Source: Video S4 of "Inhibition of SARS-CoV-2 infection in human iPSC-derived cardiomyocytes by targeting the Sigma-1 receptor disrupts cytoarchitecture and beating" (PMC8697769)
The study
The authors use cardiomyocytes derived from human induced pluripotent stem cells (hiPSC-CMs) to test what blocking the Sigma-1 receptor, an endoplasmic reticulum chaperone, does to SARS-CoV-2 infection and to the heart cells themselves. The blocker is NE-100, a selective Sigma-1 receptor antagonist.

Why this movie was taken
It belongs to a set of four recordings, of vehicle (DMSO) and NE-100 conditions, each at baseline and at 48 h. This one shows hiPSC-CMs after 48 h in 1 µM NE-100; the beating test describes no virus. Cells were plated as a monolayer in 96-well plates. Single panel, greyscale transmitted light, no fluorescent marker; recorded on an Operetta high-content imaging system. About 91 frames; frame interval, real duration and scale are not stated, and no clock or scale bar is visible in the frames seen. Beats were counted separately by eye over 60 s as synchronous contractions of the monolayer.

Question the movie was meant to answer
Do the treated cells contract spontaneously, and if so how often and in which parts of the field?

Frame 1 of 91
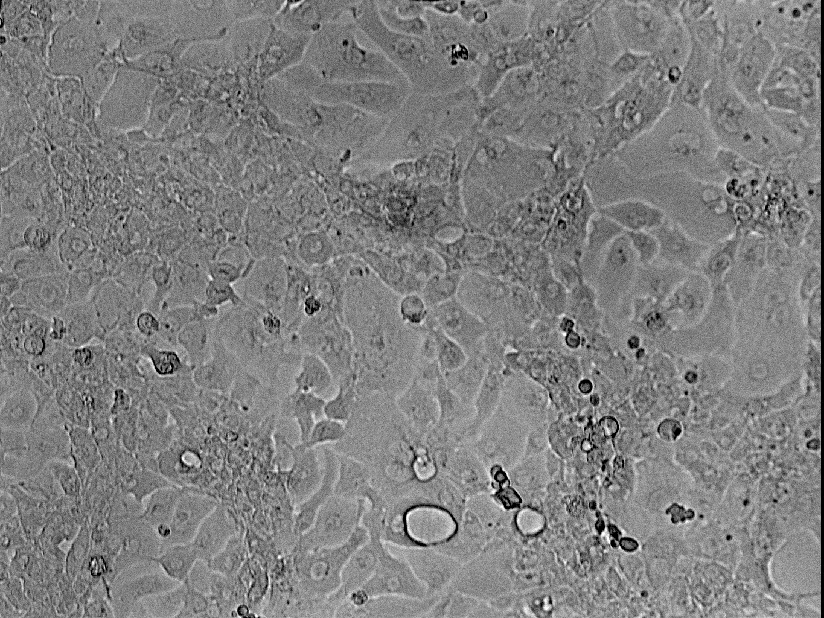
This culture is a sheet of human iPSC-derived heart cells, which normally pace themselves. In such cells, membrane currents and calcium cycling drive spontaneous depolarisation, calcium entry triggers more release from the sarcoplasmic reticulum, and sarcomeres shorten. Gap junctions pass the impulse on, so a well-coupled sheet beats together. The Sigma-1 receptor sits in the ER, notably at mitochondrial contacts, and in other work it modulates IP3 receptors and several ion channels; blocking it with NE-100 for 48 h could therefore alter pacing, calcium handling or contraction strength. The movie asks whether the beat persists.

The cells remain attached and mostly spread, but the sheet is uneven. Dense, granular tracts of packed cells, probably the richest in myocytes, run between broad, thin cells with clear nuclei, some of which may be non-myocytes; without a marker, identity is a guess. Thin or bare patches could interrupt coupling. Dark rounded bodies and clusters along the tracts are probably dead or detaching cells, and the smooth-rimmed ovals may be vacuoles or gaps. Such debris is common in these cultures, so it cannot be blamed on NE-100 without the DMSO and baseline recordings. One frame cannot show contraction; the granular tracts, and any debris tethered to them, are where shortening should show first.

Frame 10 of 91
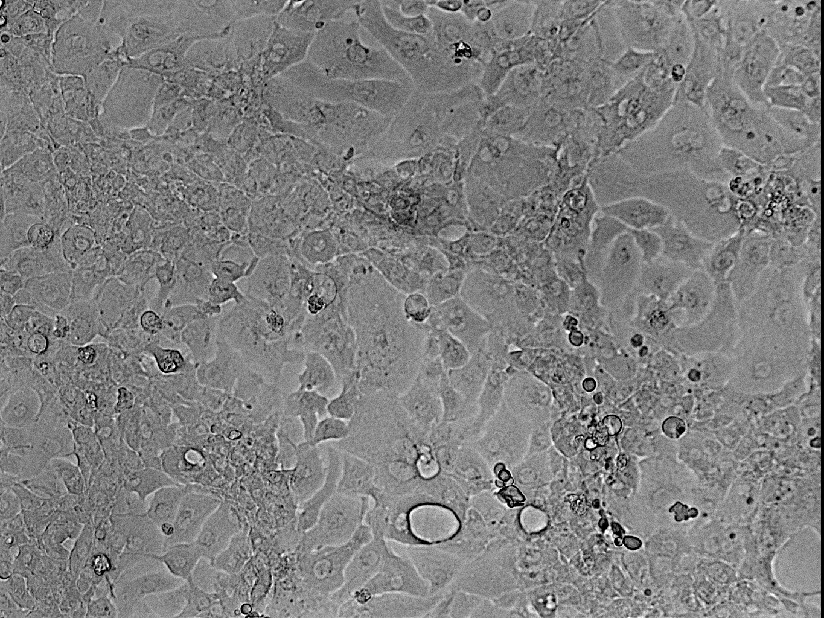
The heart-cell sheet twitches faintly twice in this interval, at frames 3 and 7, rather than lying still. In both frames the granular tracts and the dead bodies tethered to them pull slightly relative to the broad thin cells, by only a few per cent of a dead body's width, and return within a frame or two. Widely separated tracts do this in the same frame. That pull and recoil is what shortening myocytes should impose on their surroundings. The much larger common shift of cells, debris and ovals in one direction early on is stage or image movement and should not be counted as a beat.

The simplest reading is that the myocytes fire spontaneously and the impulse reaches separate tracts through coupled cells. The twitches may be weak because little calcium is released, or because the exposures caught only the end of relaxation, the peak having fallen between frames. Two events about four frames apart hint at regular pacing but are too few to establish it. Cell outlines and attachments are unchanged, with no new rounding or detachment.

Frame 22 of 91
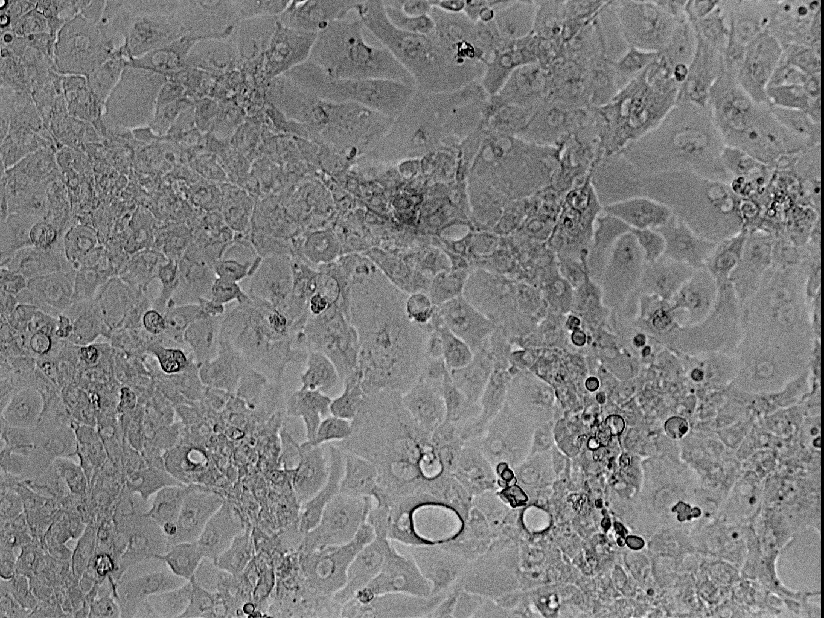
The heart-cell sheet now contracts clearly, at frames 12 and 16, with a fainter twitch at frame 21. The myocytes of a dense, tapered strip between broad thin cells shorten along its length and drag the dark body at its tip inward by roughly a sixth to a fifth of that body's width. In the same frames the debris-laden tract and the packed cells far across the field are pulled in different directions. All are nearly back in place one frame later. Such local pull and recoil, differing from place to place, cannot come from the slow rigid drift that also continues.

The process is probably the ordinary cardiac cycle: spontaneous depolarisation, calcium release, sarcomere shortening, then calcium removal and relaxation. Because distant tracts move within one frame, the impulse crosses the uneven sheet, although the order of activation is unresolved. The pull at frame 16 exceeds that at frame 12, which could reflect stronger shortening or an exposure nearer the peak. The events lie four to five frames apart, as did the earlier faint twitches, so pacing looks fairly regular. Full relaxation between them argues against contracture.

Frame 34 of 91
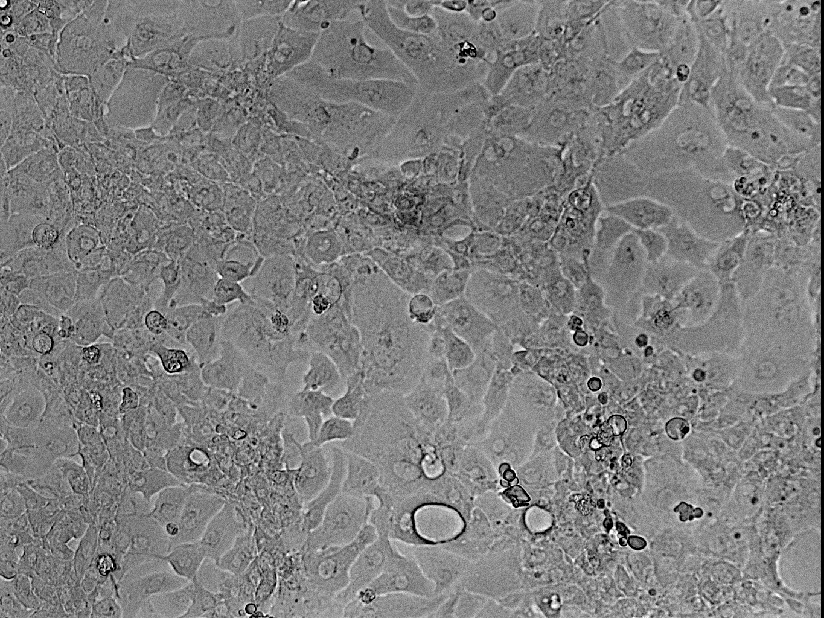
The heart-cell sheet makes its strongest contraction so far at frame 31, after a faint twitch at frame 27. At frame 31 the tapered dense strip shortens and draws the dark body at its tip inward by about a fifth of that body's width, the debris-laden tract is pulled toward its neighbours, and packed cells on the opposite side of the field converge. Nearby broad thin cells move much less. By frame 32 almost all of the displacement has gone, leaving only the end of relaxation.

The dense tracts are therefore the likely contractile part of this patchy sheet, and the thin cells mostly passive, whether non-myocytes or weakly contracting myocytes. Separate tracts still move together, which supports electrical coupling across the thin areas. The spacing of the twitches remains four to six frames, so pacing continues while the captured size varies. Since each contraction is over within about one frame, a faint event may be a full beat whose peak fell between exposures; truly variable calcium release is the alternative. The cells stay spread and attached, with no new rounding.

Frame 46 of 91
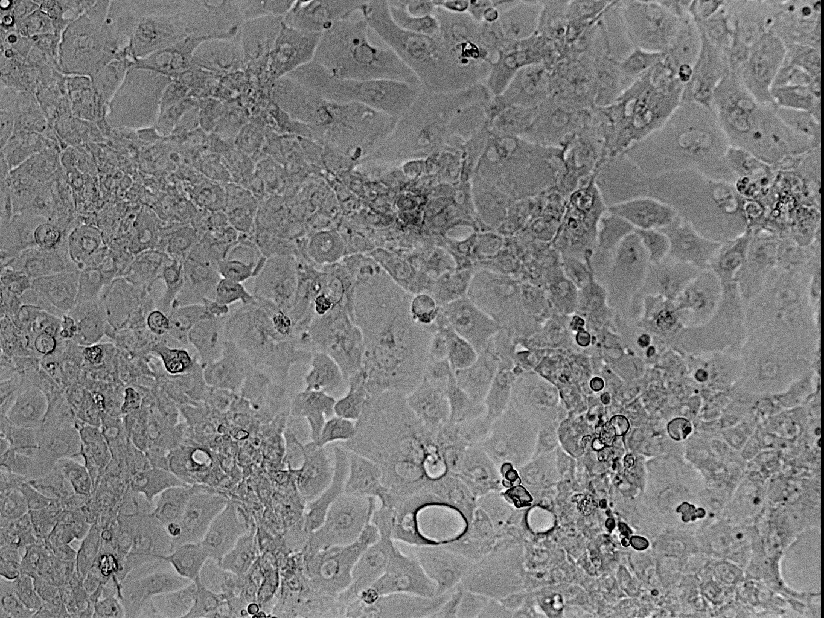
The heart-cell sheet keeps its rhythm but shows only faint pulls, at frames 36 and 41, before lying relaxed at frame 46. In each twitch the debris-laden tract and the dark body at the tip of the tapered strip move slightly in the same directions as in the strong contraction just before, at about a tenth of its size, then settle over one or two frames. The thick, dark knot of stacked cells barely moves. The slow common shift of the whole field is still drift.

The faint twitches come five frames apart, in step with the earlier strong ones, so the pacemaking cells have probably not paused. What has changed is how much shortening the frames catch. Most likely the peaks fell between exposures and only the last part of relaxation was recorded; weaker calcium release on these beats cannot be excluded without calcium imaging. The sheet reaches the same resting arrangement between twitches, with junctions around the thin cells closed and no new detachment, so there is no sign of contracture.

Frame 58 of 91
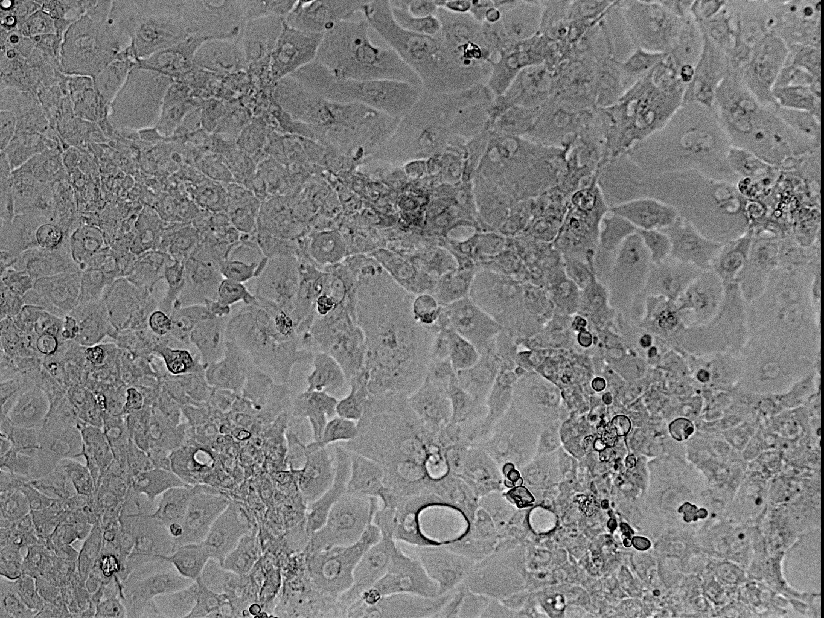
The heart-cell sheet beats at frames 47, 51 and 56, faintly, moderately and then at full strength. At frame 56 the tapered dense strip again pulls the dark body at its tip inward by about a fifth of that body's width, the debris-laden tract shifts sharply, even the largest smooth oval is tugged, and everything recoils by frame 57. The match in place and direction with the strong contraction at frame 31 shows that the same myocyte groups shorten in the same way each time.

Frame 51 looks different. The packed tract on the far side and the dark knot of stacked cells pull strongly, while the tapered strip has hardly moved. The exposure may have caught an earlier or later phase, when parts of the sheet were at different points in contraction. In other hiPSC-CM sheets, contraction can start at several sites even when excitation spreads in one direction (PMC7511828). Slow conduction between patches, or tracts with different contraction times, could both give this picture. The spacing of four to six frames persists, and the cells remain spread, joined and fully relaxed between beats.

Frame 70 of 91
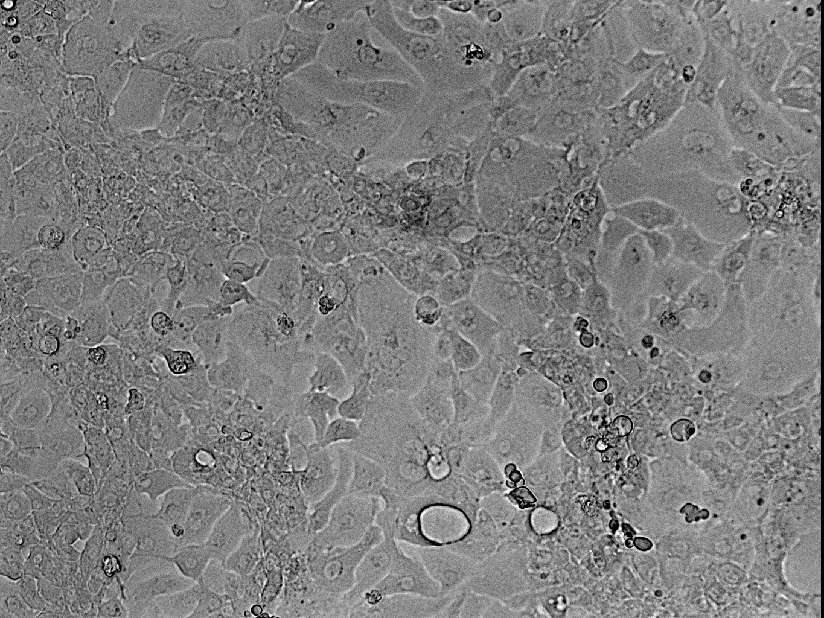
The heart-cell sheet beats again, faintly at frame 63 and clearly at frame 68. At frame 68 the tapered dense strip pulls the dark body at its tip inward by roughly an eighth of that body's width, and the debris-laden tract is drawn aside while the broad thin cells beside it hardly move; most of this has reversed by frame 69. The packed tract on the far side and the dark knot pull less than at frame 51, so the strip and the debris tract again dominate what is seen. By frame 70 the sheet is back at rest apart from the usual slow drift.

The gap before frame 63 is seven frames, slightly longer than before, and the next is five. Mild variation in spontaneous firing would explain this, as would the coarse sampling. The repeated pattern argues that the impulse still reaches the same coupled myocyte groups. Cells remain spread and joined, with no new rounding or sustained drawing-in, so nothing here points to acute death or contracture.

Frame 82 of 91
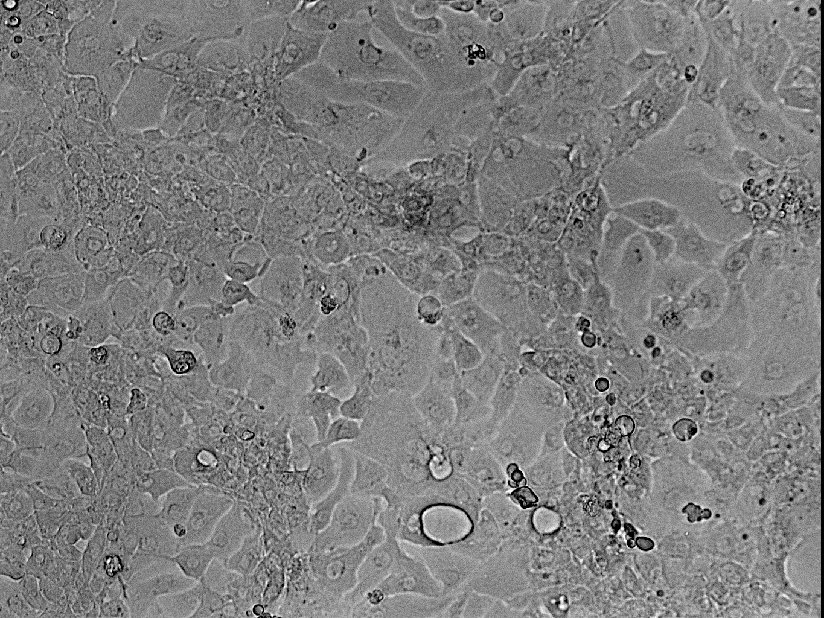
The heart-cell sheet continues to pulse, but only faintly in these frames, at 74 and 80. The debris-laden tract, the dark body tethered to the tapered strip and the packed cells across the field make the same small pull in the same frame, about a tenth of a full contraction, and ease back over the next frame or two. The rest of the movement is common drift.

The six-frame spacing fits the running rhythm, so the myocytes are probably still firing, with the peak of each contraction falling between exposures. Genuinely weaker shortening remains possible, but the small size alone does not show that force is failing, because strong and faint beats have alternated irregularly since the start. No tract twitches by itself out of step with the others, which gives no support to a pacemaker group blocked by the thin patches. The cells remain spread and joined, with no new rounding, and the sheet relaxes fully between pulses.

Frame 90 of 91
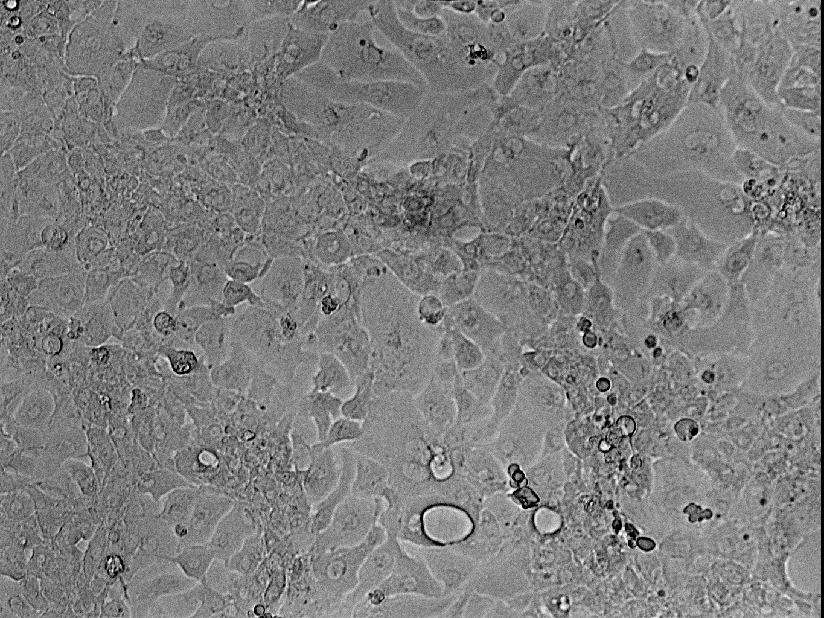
The heart-cell sheet makes one more weak, field-wide pull at frame 85 and ends the recording relaxed and attached. The debris-laden tract and the dark body at the tip of the tapered strip move in their usual directions, a little more than in the previous two twitches, and settle by frames 86 to 87. The last movement at frame 90 is drift.

Across the recording the sheet therefore beats about 17 times, four to seven frames apart and five on average, with distant tracts moving in the same frame. Spontaneous pacing, coupling and shortening all survive 48 h of NE-100 here. In the untreated 48 h recording the pulls come about every two to four frames, some 36 in the same number of frames. If both were filmed at the same interval, these treated cells beat at roughly half the untreated rate. Sigma-1 blockade could plausibly slow pacing through calcium cycling or membrane currents, but motion alone cannot choose between them, and one field per condition is thin evidence. Intact borders and lack of new rounding argue against contracture or fresh detachment.

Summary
This sheet of human iPSC-derived heart cells paces itself. Membrane currents and calcium cycling trigger depolarisation, calcium release shortens the sarcomeres, and gap junctions spread the impulse. The Sigma-1 receptor, an ER chaperone, modulates calcium and ion channels in other work, so 48 h of NE-100 could alter several of these steps.

The treated sheet still beats. At frames 12, 16, 31, 51, 56 and 68 the dense tracts shorten and pull attached dead bodies and neighbours by different amounts in different directions, and nearly all of this reverses one frame later. Fainter pulls, about a tenth as large, occur at frames 3, 7, 21, 27, 36, 41, 47, 63, 74, 80 and 85, on the same rhythm. They are probably beats whose peak fell between exposures, though weaker shortening is possible. A slow rigid shift of the whole field, fastest early, is drift and hides these small movements. The sheet relaxes fully between beats, and cells stay attached without evident new rounding or contracture. Real times are unknown, so only frame numbers can be given.

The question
Yes, the treated cells contract spontaneously. I count about 17 beats, four to seven frames apart and five on average; the frame interval is unknown, so this is not a rate per minute. Frames 31 and 56 show the contraction best. Movement is largest in the tapered dense strip carrying a dark body at its tip (about a fifth of that body's width), in the debris-laden tract and in packed tracts across the field; the broad thin cells move least. Distant tracts move in the same frame, so the beat is sheet-wide, although frame 51, when the far tract and the dark knot pulled but the strip hardly did, hints at differences in timing.

The same measure finds about 31 to 36 beats in each of the three comparison recordings (untreated at baseline and 48 h, and a second baseline that is probably the NE-100 group's). If all were filmed at the same interval, the NE-100 sheet beats at roughly half their rate. That fits a slowing by NE-100, but it rests on one field per condition, and differences in patchiness or cell density could contribute.

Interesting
First, packed granular tracts that move lie between broad, thin cells that hardly do. Non-myocytes or weak junctions might delay some myocyte groups, which could explain the unusual pattern at frame 51. The patchiness is clear, but cell identity and coupling are guesses. Staining for cardiac troponin T, vimentin and connexin 43, with fast calcium imaging across the gaps, would test this.

Second, rounded dark bodies gather on some dense tracts, yet no obvious new ones appear, and several are tugged at each beat, so they are attached. They may record death or detachment before filming, or debris trapped by rough tissue. I am fairly confident that they persist, but not of their cause. Caspase and membrane-permeability dyes, followed from baseline in NE-100 and DMSO wells, would date the loss.

Third, large smooth-rimmed ovals persist throughout, and the largest is tugged slightly at the strong beats. They could be swollen vacuoles, perhaps from ER or lysosomal stress, or stable holes held open by the surrounding cells. I am unsure which. Membrane, ER and lysosome dyes with confocal sections would distinguish them, and counts in DMSO wells would test any link to NE-100.

